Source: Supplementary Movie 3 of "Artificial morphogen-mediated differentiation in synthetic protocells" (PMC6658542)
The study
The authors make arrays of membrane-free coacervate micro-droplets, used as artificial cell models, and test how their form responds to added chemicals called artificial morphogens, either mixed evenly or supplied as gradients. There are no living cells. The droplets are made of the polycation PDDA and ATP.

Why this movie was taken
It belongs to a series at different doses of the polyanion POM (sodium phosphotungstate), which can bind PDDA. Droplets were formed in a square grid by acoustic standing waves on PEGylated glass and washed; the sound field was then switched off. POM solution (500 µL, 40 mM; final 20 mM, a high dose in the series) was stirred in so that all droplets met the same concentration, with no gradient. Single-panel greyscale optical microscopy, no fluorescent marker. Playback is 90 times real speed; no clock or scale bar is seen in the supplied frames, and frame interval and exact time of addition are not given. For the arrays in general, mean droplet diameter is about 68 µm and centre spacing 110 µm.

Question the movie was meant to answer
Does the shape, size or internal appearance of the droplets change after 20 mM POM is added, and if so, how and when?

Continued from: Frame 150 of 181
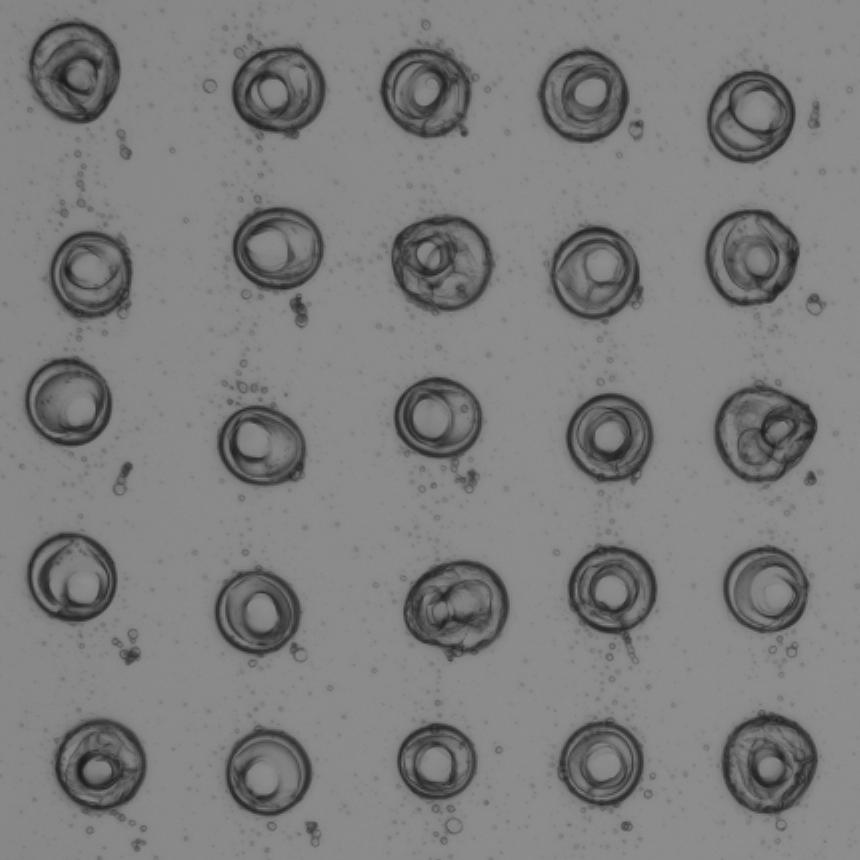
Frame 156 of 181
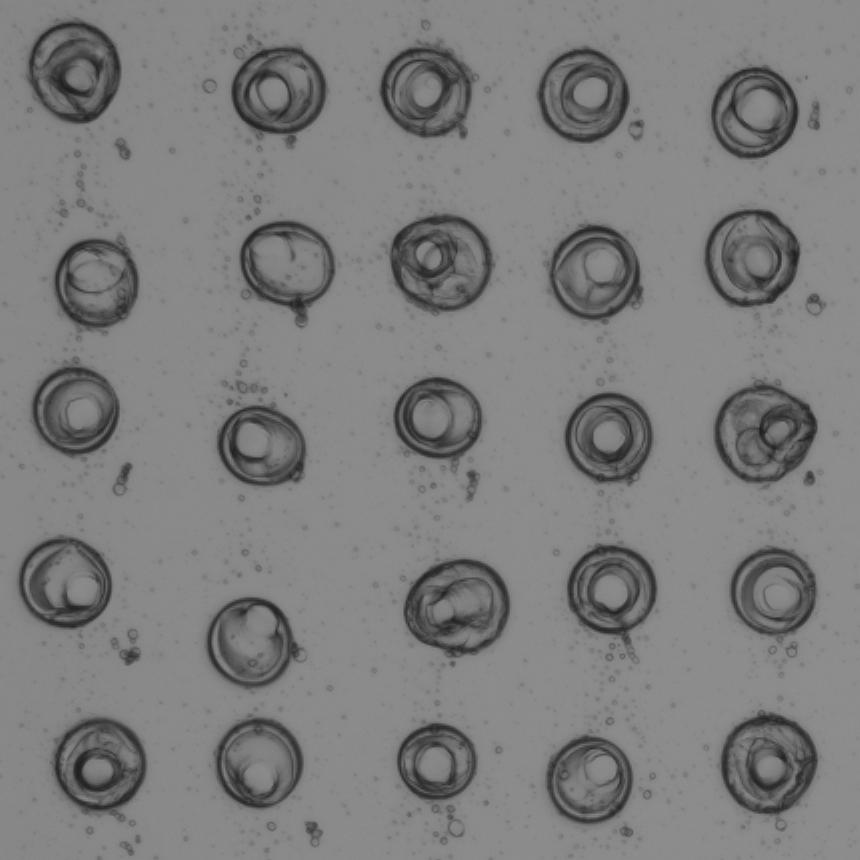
Many early converters are now leaning or swinging over the glass as their shells round up. The largest shift, in a droplet one row in from the array's edge, follows a slow creep: it jumps to full speed at the start, then slows steadily after covering more than a third of a diameter. Sudden start and gradual decay look like something giving way and the shell then relaxing viscously. Others move less and in different directions while nearby satellites stay put, so local pulling or partial release of the base fits better than flow. The shifting droplet slides over one stationary satellite, still visible through it, so its body probably overhangs the glass.

In most of the shifting droplets the bright disc stays close to the spot where the droplet first sat, as the shell moves around it. This is strong support for a base contact, or a chamber pinned to it, that anchors one side while the shell bulges off the other. In the same study's 1 mM array, balloon-shaped shells likewise bulge away from a bright disc near their original site.

In another shifting droplet the disc fades and one clear space nearly fills the shell, perhaps as the base detaches and its chambers join. The large late converters stay anchored and change little.

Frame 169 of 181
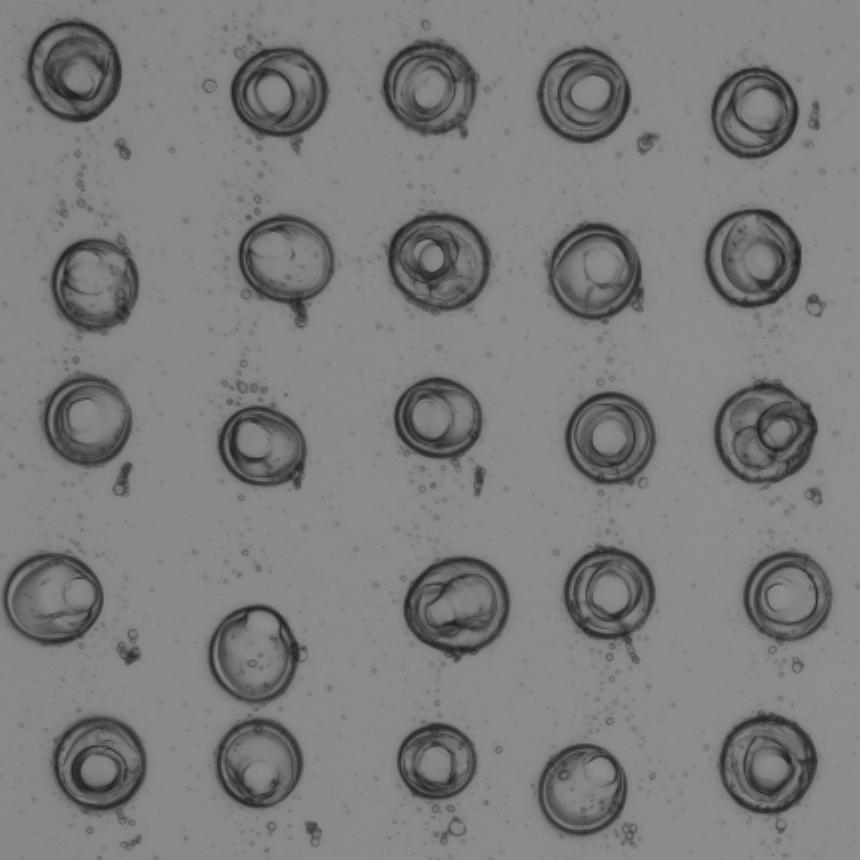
The protocells are still rounding and stretching their shells as they hollow, and the swinging ones now slow to a halt. Two droplets in the row next to the array's edge lengthen by about 6 and 9 per cent, away from their bright discs. Such stretching without rupture suggests a shell that still yields to internal pressure, probably from water uptake, although a tilting body would also look longer from above.

Five or so droplets shift in different directions while their discs hold position on the glass. This strengthens the reading of the disc as a base contact, or a chamber pinned to it. Most movement comes early, then fades, as if each shell were reaching a new balance between pressure and adhesion.

Late converters now join in: one in the second row loses its dented side and becomes nearly circular, and folded texture thins in others. The most deeply notched droplet keeps its dent and several chambers, so hollowing is not yet uniform.

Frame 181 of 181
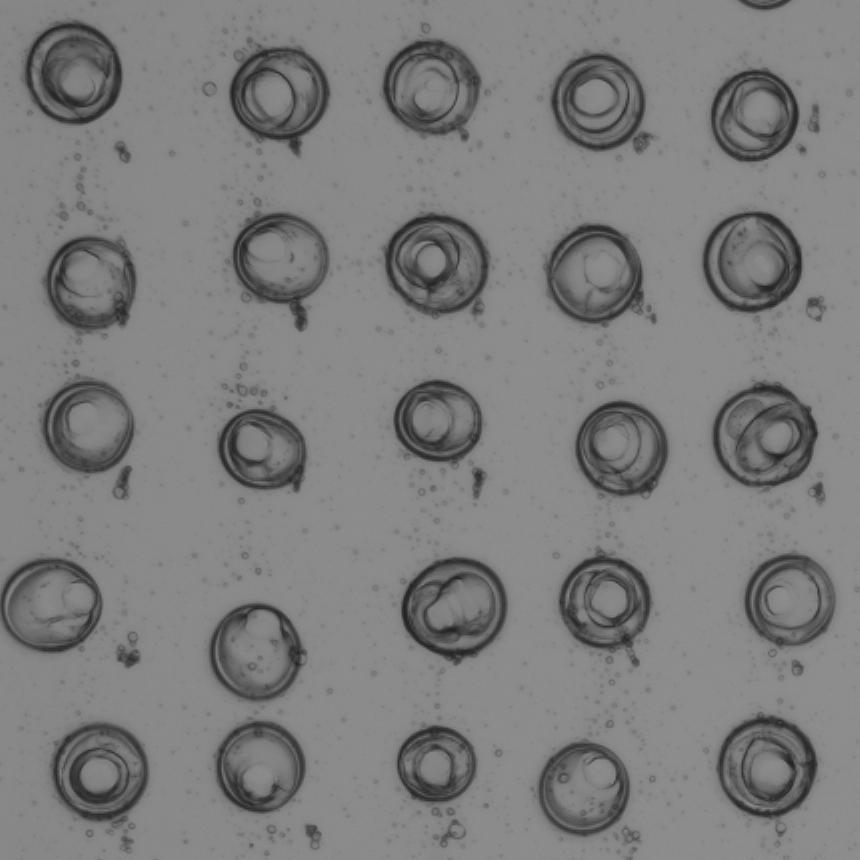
The protocells end the movie still maturing, as one of the last crowded interiors gives way by coalescence. In the most deeply notched droplet, a lower compartment and the ring around the bright disc join within the first frame step into one elongated chamber, which then barely changes. A second compartment remains, and so does the angular side. Such an abrupt join fits a thin coacervate partition breaking, and shows that even this late converter still has a fluid interior.

Two shells swing by about a sixth of their diameter, one early and one mid-interval, each gathering speed and then stopping within a frame or two. Their discs hardly move, which again favours local adhesion at the base over flow. The rim of a neighbour from outside the view also leans in. A few shells widen by several per cent, probably through continued water uptake.

Overall, 20 mM POM produced creased, skin-like surfaces almost at once, then, after a long delay, vacuoles, merging and rounding. All 25 remain without visible rupture or fusion with one another, and finish about 11 per cent wider than they began (range 6 to 20). They are probably becoming water-filled vesicles with PDDA–POM shells, though composition was not imaged and hollowing remains uneven.

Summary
Each protocell is a membrane-free liquid of PDDA and ATP, held together by exchangeable charge pairs and rounded by interfacial tension. POM, a multivalent polyanion, probably displaces ATP at the surface and crosslinks PDDA there first, then works inward. Frame numbers stand in for times, because the frame interval is unknown.

All 25 droplets are round and clear in frames 1–2. By frame 3 they are creased, dented and about 6 per cent narrower, as expected if a solid-like skin formed. Folds deepen until about frame 27, and the outside then looks arrested through frame 73. The smallest droplet fills with compartments, probably watery vacuoles, at about frame 77; 17 have done so by frame 96 and all by frame 115.

Vacuoles then merge into fewer, larger chambers, implying a still-fluid interior, while the skins unfold and round up, probably under osmotic pressure. From about frame 141 several shells swing over the glass around bright discs that mostly keep the droplet's original place. At frame 181 most are nearly round and probably hollow, with no rupture or mutual fusion seen.

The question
Yes, all three change, in two stages. Shape and surface respond almost at once: smooth spheres in frames 1–2 become folded, dented bodies in frames 3–4. Internal structure changes after a long delay, with compartments from about frame 77, merging through frames 96–150 and mostly one or a few large chambers by frame 181, when most folds have smoothed out. Size dips early, recovers by about frame 50, and ends about 11 per cent above the start (range 6 to 20).

The dose matters. The study's 0.5, 1 and 2 mM arrays never show this creasing. At 1 and 2 mM the droplets contract while round and form vacuoles within a few frames, with no arrested stage, although frame intervals may differ. The high dose therefore seems to delay vesicle formation rather than prevent it; the supplement calls this kinetic inhibition of spherical vesicles. A dense skin that slows exchange would explain it, but the movie does not report skin density.

Timing and mechanism are answered only in part. The moment of addition and frame interval are unknown, and there is no POM-free control here. A PDDA–POM shell and a watery lumen remain inferences in this movie, since composition was not imaged; other work describes such vesicles as osmotically formed, with a water-filled lumen (PMC9910039, PMC6941959).

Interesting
Vacuole onset follows size closely. Across all 25 droplets, onset runs from about frame 77 to 110 and its rank correlation with starting diameter is above 0.95. The delay grows roughly as diameter to the power 1.4, between the 1 expected if the skin limits entry and the 2 expected for diffusion through the body. I am sure of the ordering, much less of the cause, because the size range is narrow. Test: use a wider size range, and image labelled ATP to see whether a front moves inward.

Shells swing while their bright discs stay nearly still (frames 141–181). In nearly all droplets the disc lies over the original droplet centre, even where the body was displaced from frame 3 on, so it is probably the adhesive base or a chamber pinned to it. The 1 mM array ends in balloons bulging from similar discs, so these leaning shells may be a late, weak version of that form. Fairly sure of the anchor, unsure of the link. Test: side-view confocal imaging, interference imaging of the contact, and less adhesive glass.

The first distortion is shared along columns: by frame 4, both edge columns shift mostly one way and the central column the other. Satellites stay put, so the field itself did not drift. One uniform stream would not give opposite shifts; uneven stirring flow, or a tilt left by the acoustic field, could. I hold this tentatively, from one array. Test: add POM without stirring, reverse the flow, or rotate the array.

